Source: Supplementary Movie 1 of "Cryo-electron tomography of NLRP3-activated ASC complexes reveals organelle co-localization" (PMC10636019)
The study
The authors use light microscopy and cryo-electron tomography to study the inflammasome adaptor protein ASC and the organelles of immortalized mouse bone marrow-derived macrophages (iBMDMs) after the NLRP3 inflammasome is activated.

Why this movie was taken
It is part of the basic characterisation of the live iBMDM line overexpressing ASC-mCerulean. The methods describe priming with LPS for 3 h before nigericin, the NLRP3 stimulus. Left panel: nigericin without inhibitor. Right panel: nigericin with the caspase inhibitor Z-VAD-FMK. The panels show different cells. Cyan is most likely ASC-mCerulean; the caption does not name the colours. A red signal is also present, but the material available does not say what it reports. The grey background appears to be transmitted light. Each panel has a printed clock, from 00:00 to 24:30 (min), about 30 s per frame over 50 frames; it is not stated whether zero is the moment nigericin was added. Scale bar 10 µm.

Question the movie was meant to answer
How do the distribution of ASC and the state of the cells change over time after nigericin, and does the caspase inhibitor make a difference?

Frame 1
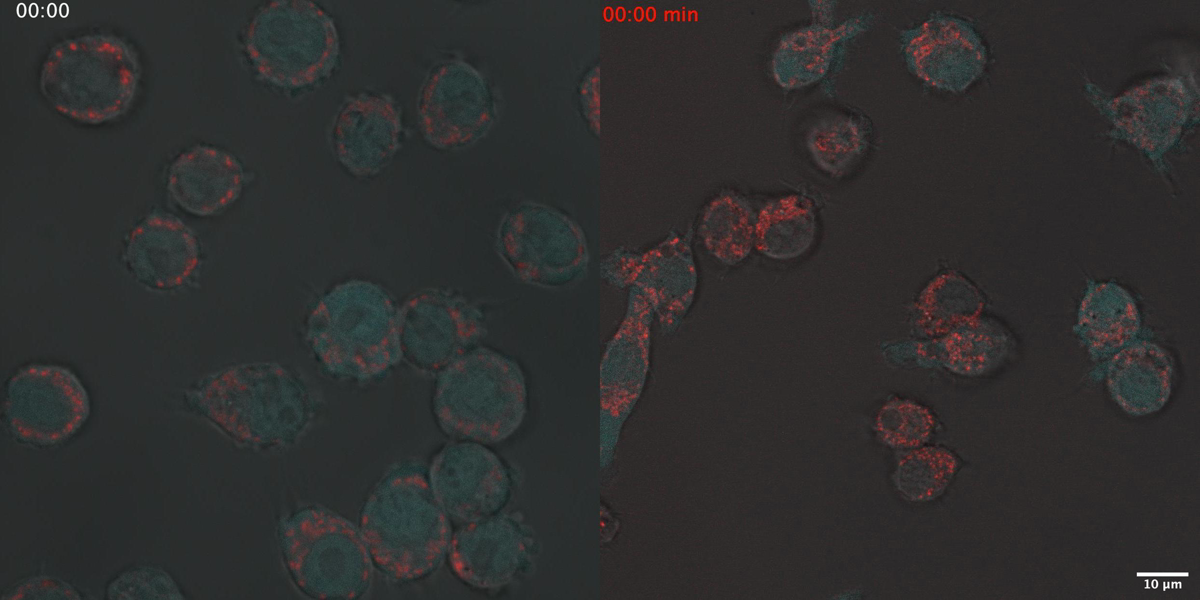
These macrophages are poised to make an inflammasome but have not visibly assembled one. In other work, LPS priming raises NLRP3 and pro-IL-1β; nigericin, a potassium/proton ionophore, then drains cell potassium and disturbs organelles, and NLRP3 responds by nucleating ASC. ASC's pyrin and CARD domains polymerise, collapsing the soluble pool into usually one micrometre-sized speck per cell, which recruits and activates caspase-1. Caspase-1 cleaves gasdermin D, whose pores let the cell swell and lyse. Z-VAD-FMK blocks caspases, downstream of ASC, so the comparison asks whether specks can form while death is delayed.

At the clock's start, ASC-mCerulean is still soluble: it fills cell bodies as a faint, even haze, apparently including nuclei, with no speck evident in either panel. Its level varies, and several inhibitor-treated cells show almost none, so a speck there could be hard to detect. The second label marks granular structures around the nucleus and beneath the cell edge, probably organelles such as mitochondria or lysosomes. Membranes look intact, with fine surface projections and no ballooning. Some cells are elongated or extend processes, more so with inhibitor, but these are different cells, so that difference cannot yet be credited to the drug.

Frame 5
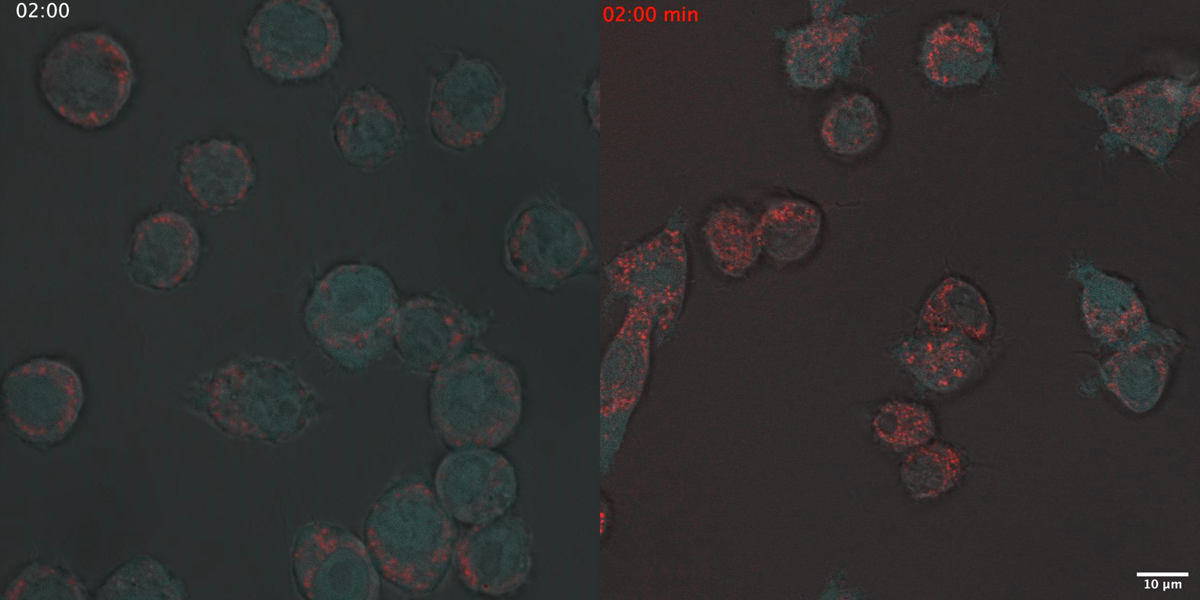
The macrophages are still upstream of ASC assembly: in both panels ASC-mCerulean stays diffuse, with no cell losing its haze into a speck. In other work, potassium efflux and NLRP3 activation must precede nucleation, and the collapse into a speck then takes only a few minutes, so a quiet period like this is expected, though its true length is unknown without the nigericin time.

The cells remain alive and mechanically active. With inhibitor, one cell of the right-hand pair pushes out a broad protrusion while a cell in the central pair draws its process in, probably by actin remodelling. The labelled granules shift within cells but keep their punctate form, so organelle disruption is not evident. No cell balloons, so there is no sign of lysis for the inhibitor to prevent yet.

One correction: a small inhibitor-treated cell that seemed nearly ASC-free now shows a haze over its nucleus, probably because its midplane came into focus.

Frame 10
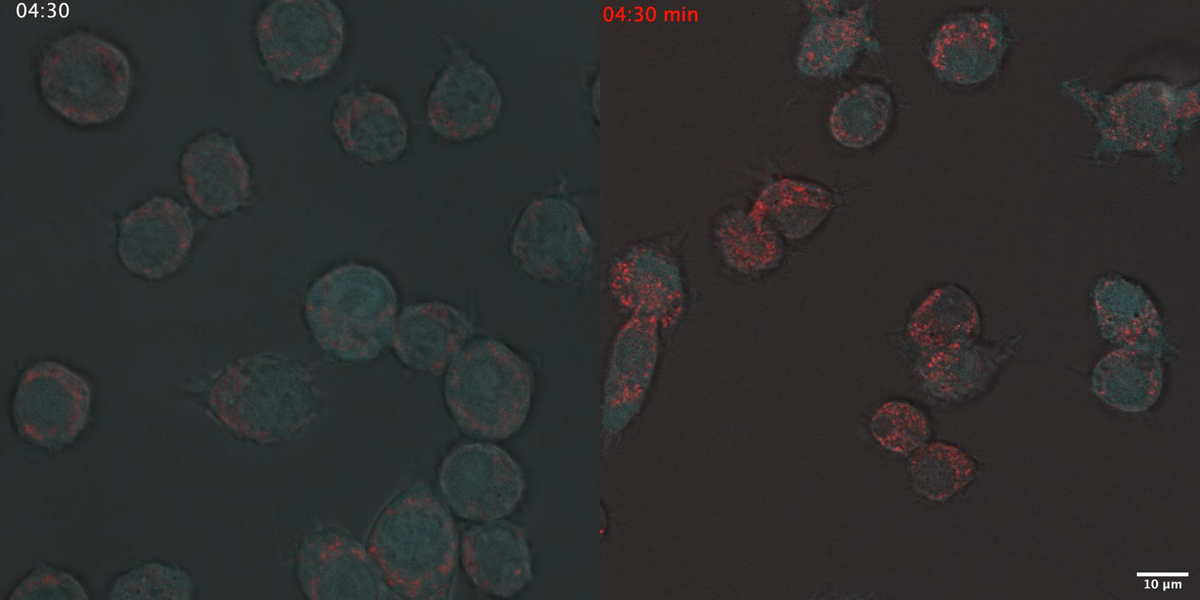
The macrophages still have not assembled ASC specks: ASC-mCerulean remains a diffuse haze in both panels, including the brightest cells, so any NLRP3 signalling is still upstream of visible ASC condensation.

The organelles and cell shape are changing, though. With inhibitor, one cell of the upper pair gathers its labelled granules into a band beside its nucleus, running from its neighbour's contact toward a growing tip. That probably reflects cytoskeletal repositioning of organelles around the nucleus. The upper elongated cell shortens and rounds, and the right-hand pair's upper cell withdraws its earlier protrusion, while the central pair's lower cell sends out a new process. Because extension and retraction coexist, this looks like ongoing actin remodelling rather than a uniform death response.

Without inhibitor, the granular label fades in many cells while their outlines stay intact. Nigericin altering organelle ion gradients could do this if the label depends on them, but bleaching or focus drift could too. No cell balloons, so lysis is not evident.

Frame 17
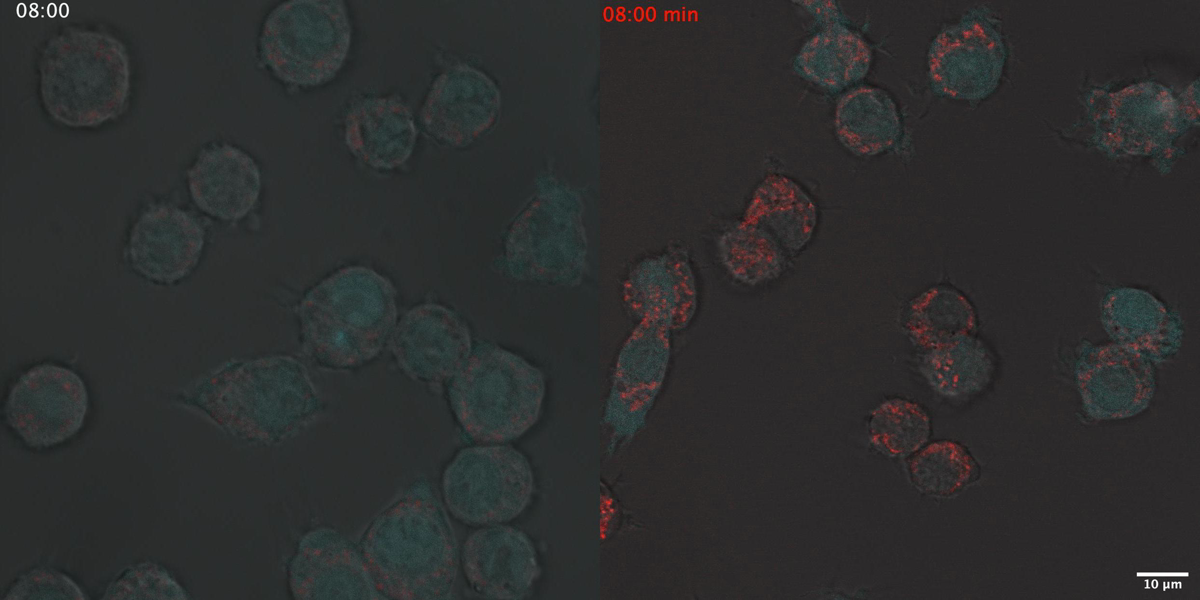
The first macrophage is now condensing ASC. In the large uninhibited cell at the upper end of the central chain, a small ASC-mCerulean focus appears at 08:00, and its cytosolic haze falls by about two-thirds in the same 30 s. Cytosolic ASC is therefore probably being swept onto a seed almost at once. The nuclear haze is unchanged, so the envelope probably delays nuclear ASC from joining. The focus is soft and dim for the amount of ASC lost, so most of the speck probably lies above or below the focal plane. No other cell has a visible focus, and all those with inhibitor keep diffuse ASC.

The granular label fades further without inhibitor, to roughly a quarter of its starting brightness, but stays punctate and fairly bright with it. Caspase activity need not explain this, since different cells, label loading, illumination or bleaching could contribute.

Cells still remodel their cortex. With inhibitor, the upper pair's cell withdraws its tip and rounds while keeping the granule band beside its nucleus, and the right-hand pair's lower cell broadens. Without inhibitor, the spindle-shaped cell lengthens its process. No cell balloons, so lysis has not visibly begun.

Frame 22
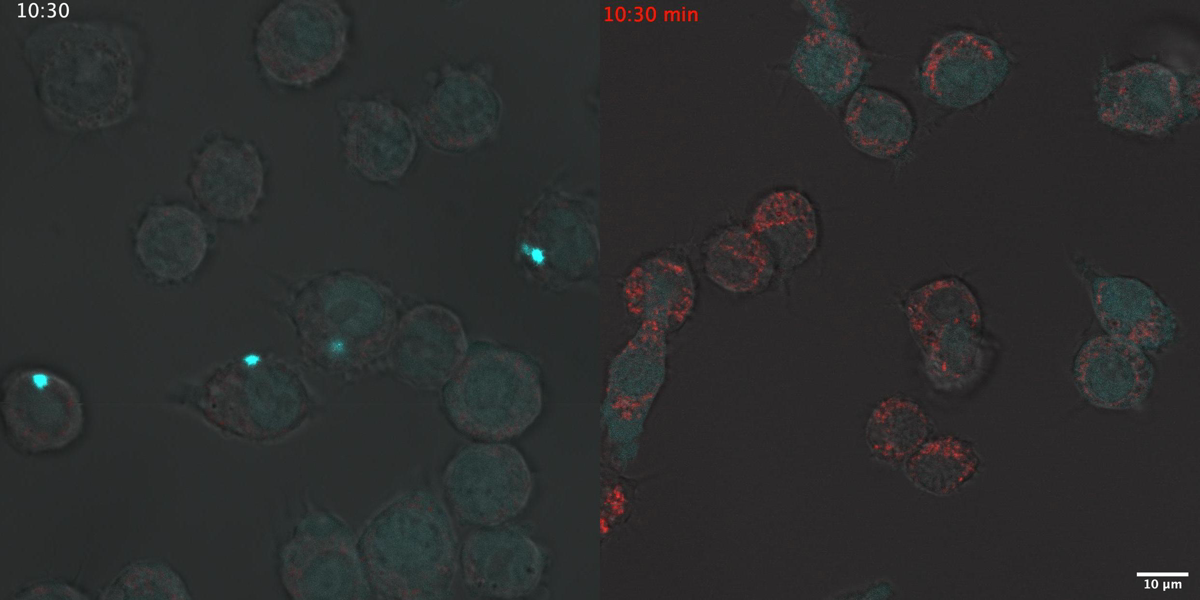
ASC is now condensing across the uninhibited macrophages, and once a cell commits, the step is fast. The cell at the panel's inner edge gains a pinpoint of ASC-mCerulean at 08:30 and a bright speck with a smaller satellite by 09:00. The leftmost round cell and the spindle-shaped cell follow at 09:30, their specks enlarging over the next minute. The cytosol clears as a speck grows, while the nucleus keeps most of its haze and dims more slowly. A cytosolic seed therefore probably takes cytosolic ASC first, and nuclear ASC must cross the envelope to reach it. The staggered onset suggests that each cell crosses its own nucleation threshold. The top-centre cell clears its cytosol in the same way by 10:30 with no speck in view, so its speck may lie out of plane.

The first focus, in the chain, persists but stays blurred, as expected of a speck away from the focal plane.

Membrane failure has also begun. Between 09:00 and 09:30 the upper-left cell abruptly spreads and loses its dark rim, and by 10:30 its nuclear outline stands bare inside a swollen margin, consistent with lysis. Its ASC haze was always faint and no speck is visible, so the cause is unclear. Speck-bearing cells have not ballooned. Inhibitor-treated cells keep ASC diffuse and still remodel their edges; because caspases act downstream of ASC, this lag may reflect timing or expression rather than Z-VAD.

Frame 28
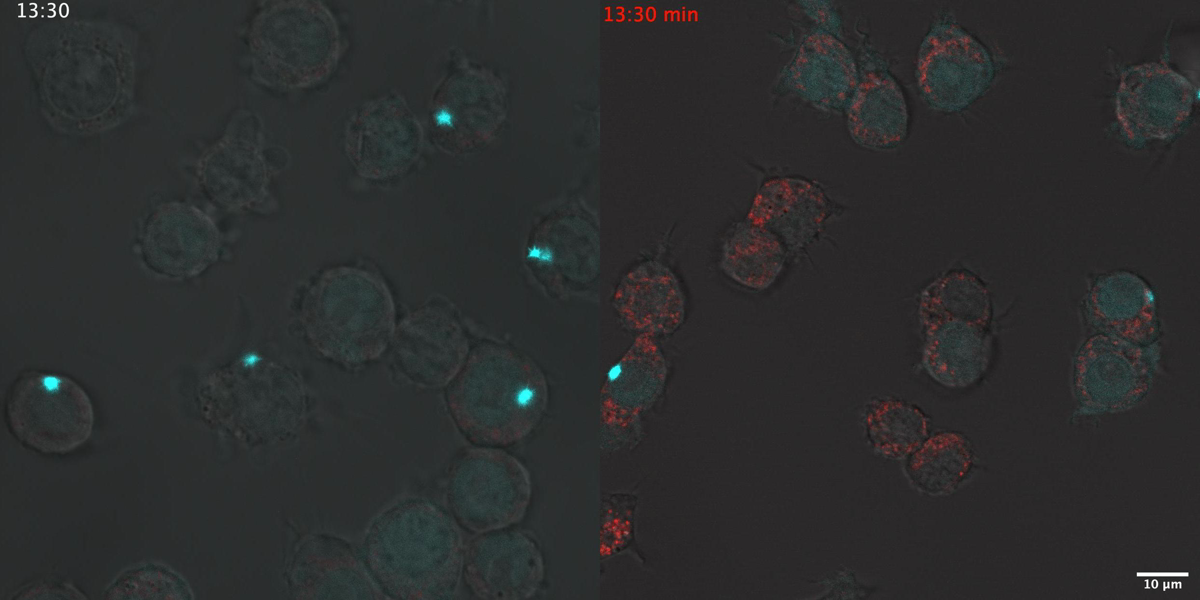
Inhibitor-treated macrophages now assemble ASC specks too, so Z-VAD does not prevent condensation, as expected if caspases act downstream. A speck appears at the panel's outer edge at 12:00. The elongated cell shows a faint focus at 12:30 that is bright by 13:00, and the right-hand pair's upper cell starts one at 13:30. In both cells ASC-mCerulean leaves the cytoplasm while the nucleus stays hazy, the same order as without inhibitor, so this step does not depend on the caspases Z-VAD blocks.

Without inhibitor, the upper-right pair's right cell forms a speck from 11:00, and the large round chain cell goes from pinpoint to full speck between 12:00 and 12:30. A bottom-group cell shows a soft focus from 11:00 to 12:00 and its cytosol clears, after which the focus leaves view, probably into another plane. The first chain focus dims sharply at 13:00 and leaves only a smudge; the cytosol stays cleared, so the speck probably drifted out of focus rather than dissolved.

The speck-bearing spindle cell turns ragged, and its remaining nuclear haze drops within 30 s at 13:00, consistent with soluble ASC leaking through a permeable membrane, while the leftmost speck-bearing cell stays intact. One cell of the upper-middle pair becomes ragged by 13:30 without a visible speck; its speck may lie out of plane.

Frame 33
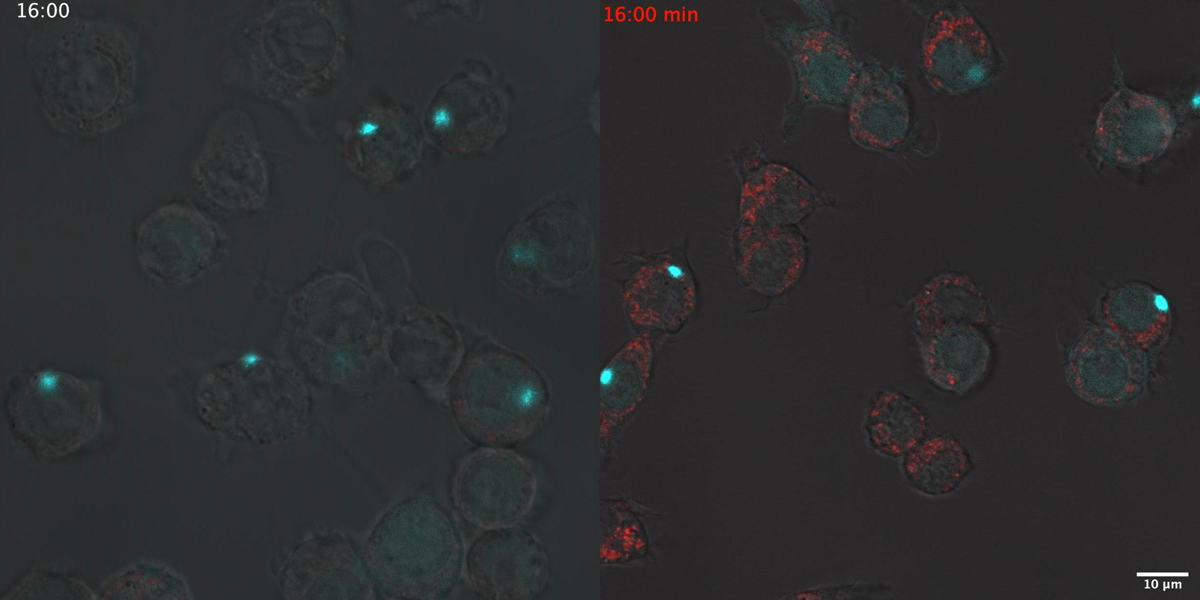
Both conditions keep recruiting macrophages into ASC assembly, but membrane damage is visible mainly without inhibitor. The uninhibited upper-right pair's left cell shows a faint focus at 14:00 that is a bright speck by 14:30. The chain's upper cell turns ragged around 14:30 and has lost its nuclear haze by 16:00, when its nuclear outline stands bare; its speck, blurred since 13:00, comes partly back into view from 15:00. A clear balloon has risen from its smaller neighbour by 16:00, probably membrane lifting off as water enters; in other work, nigericin-treated macrophages balloon this way during pyroptosis before the membrane finally ruptures (PMC9754625). The inner-edge cell, which has carried its specks since 08:30, flattens and spreads at 15:30–16:00, and the leftmost cell puts out its first blebs. The top-centre cell also becomes ragged, about four minutes after its cytosol cleared. Blurring of older specks probably reflects focus shift and the collapse of the cells holding them, not disassembly.

With Z-VAD, the right-hand pair's upper speck reaches full size by about 14:30, while nuclear haze falls more slowly, roughly halving by 16:00, consistent with slow exit of nuclear ASC. The elongated cell's round neighbour condenses a speck at 15:30 despite its very faint haze, and a top cell gains a blurred focus as its cytosol clears. These cells keep their outlines and punctate granules, consistent with blocked lysis, though most specks are only minutes old.

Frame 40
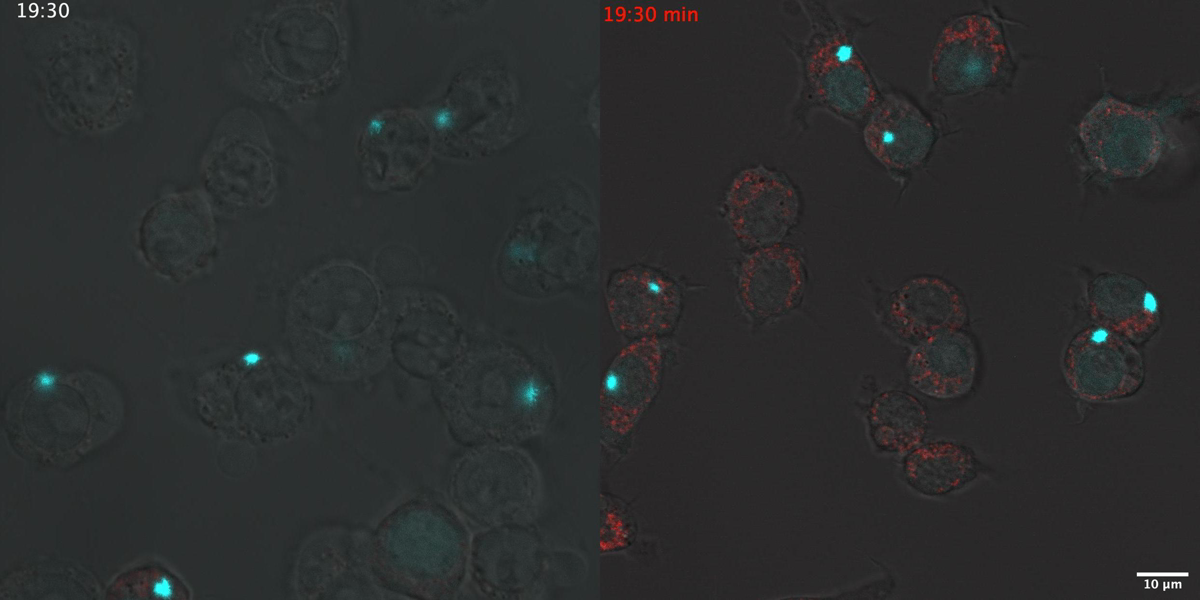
Pyroptosis is overtaking the uninhibited macrophages, while Z-VAD-treated ones form specks and stay intact. The leftmost cell, which has carried its speck since 09:30, lifts its margin from about 16:30, is clearly swollen by 17:30 and shows a bared nuclear outline by 18:30. The large round chain cell, with a full speck since 12:30, loses its remaining ASC-mCerulean haze and spreads after 17:30. Speck-to-damage delays therefore vary by minutes, probably because caspase-1 activity, pore number and membrane repair differ between cells. The specks persist through this damage, as expected of a stable polymer. The cell below the large chain cell loses its haze between 16:00 and 17:30 without a visible speck; leakage or an out-of-plane speck could explain this. The haze-filled bottom cell clears its cytosol between 17:30 and 18:30 while its nucleus stays bright and its outline intact, so it has probably formed a speck outside the focal plane. A bottom-edge cell gains a speck at 18:30.

With Z-VAD, both cells of the top pair and the right-hand pair's lower cell start foci by 18:00, bright by 18:30, again with haze remaining over the nucleus. The central pair's lower cell is also left with haze mainly over its nucleus by 19:30 with no speck in view. The elongated cell has kept its outline and granules for about seven minutes since its focus appeared, strengthening the case for caspase-dependent lysis, though some uninhibited cells took as long.

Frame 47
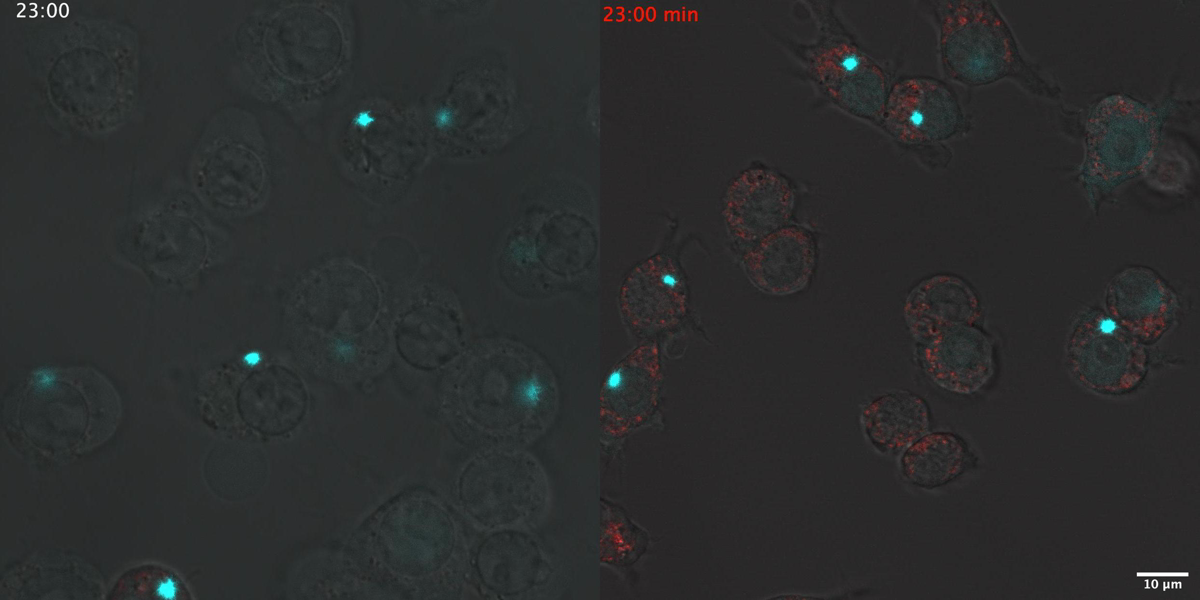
Lysis continues to spread through the uninhibited macrophages, while Z-VAD-treated cells hold their contents. The lower cell of the upper-middle pair turns ragged at 20:00–20:30 and then flattens. The bottom cell, whose ASC-mCerulean was already confined to its nucleus, keeps that nuclear haze to 21:30, then loses over a third of it by 23:00 as its nuclear outline is bared. Since cytosolic clearing came minutes before, this second loss fits leakage through a failing membrane. A thin-walled balloon beside the spindle cell grows from about 7.5 to 13 µm across, so fluid still enters ten minutes after that cell's haze was lost; its lifted membrane must still be partly closed.

With Z-VAD, nuclear ASC keeps draining: the top pair's left cell and the right-hand pair's lower cell have each lost about half their nuclear haze since 18:00, while the speck-free upper-right cell has not dimmed, so bleaching is not the main cause. The right-hand pair's upper speck blurs to a smudge by 22:00, but its cytosolic haze does not visibly recover, so it probably left focus rather than dissolved. The elongated cell's round neighbour supports this: its speck fades around 20:30 and is fully back by 22:30. The elongated cell has now survived over ten minutes with its speck, while the speck-free upper-right cell extends processes, showing that its cytoskeleton still works. Protection therefore looks sustained, though permanent rescue is untested.

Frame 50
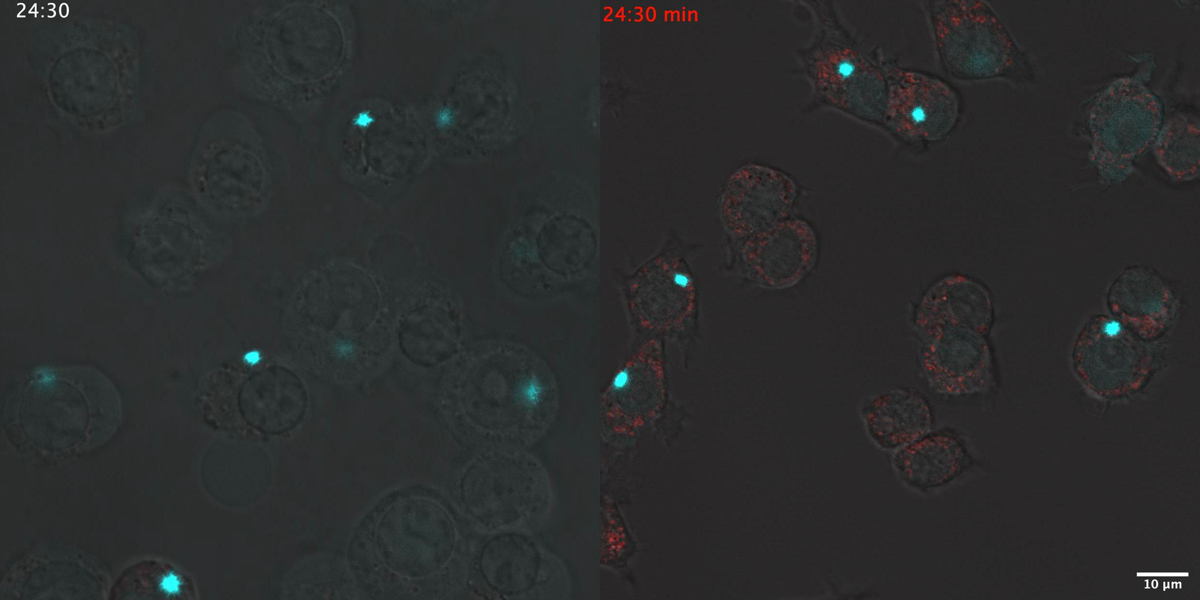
The two populations end in different states: most uninhibited macrophages are now inert remnants, while Z-VAD-treated cells live on around their specks. Without inhibitor, the bared nuclei and most specks hold still, as expected once lysis stops active transport and cortical movement. The balloon beside the spindle cell is the exception, widening slightly to about 14 µm, which needs only passive water entry through a membrane that is still partly sealed. The bottom cell's remaining nuclear ASC-mCerulean haze fades little further and now looks patchy, so part of it may be bound or slow to leave. One cell has not yet broken down: the bottom-edge cell still has granular label and a dark outline six minutes after its speck formed; its speck shifts slightly, so it may be in the lag before rupture.

With Z-VAD, specks move with their cells. The speck-bearing cell left of the upper central pair withdraws its longer processes and puts out fine spikes, so condensed ASC alone does not stop actin remodelling. The upper-right cell keeps its haze without a visible speck.

Together this supports ASC condensation proceeding without caspase activity and lysis requiring it, though separate fields and an end at 24:30 cannot distinguish prevention from long delay.

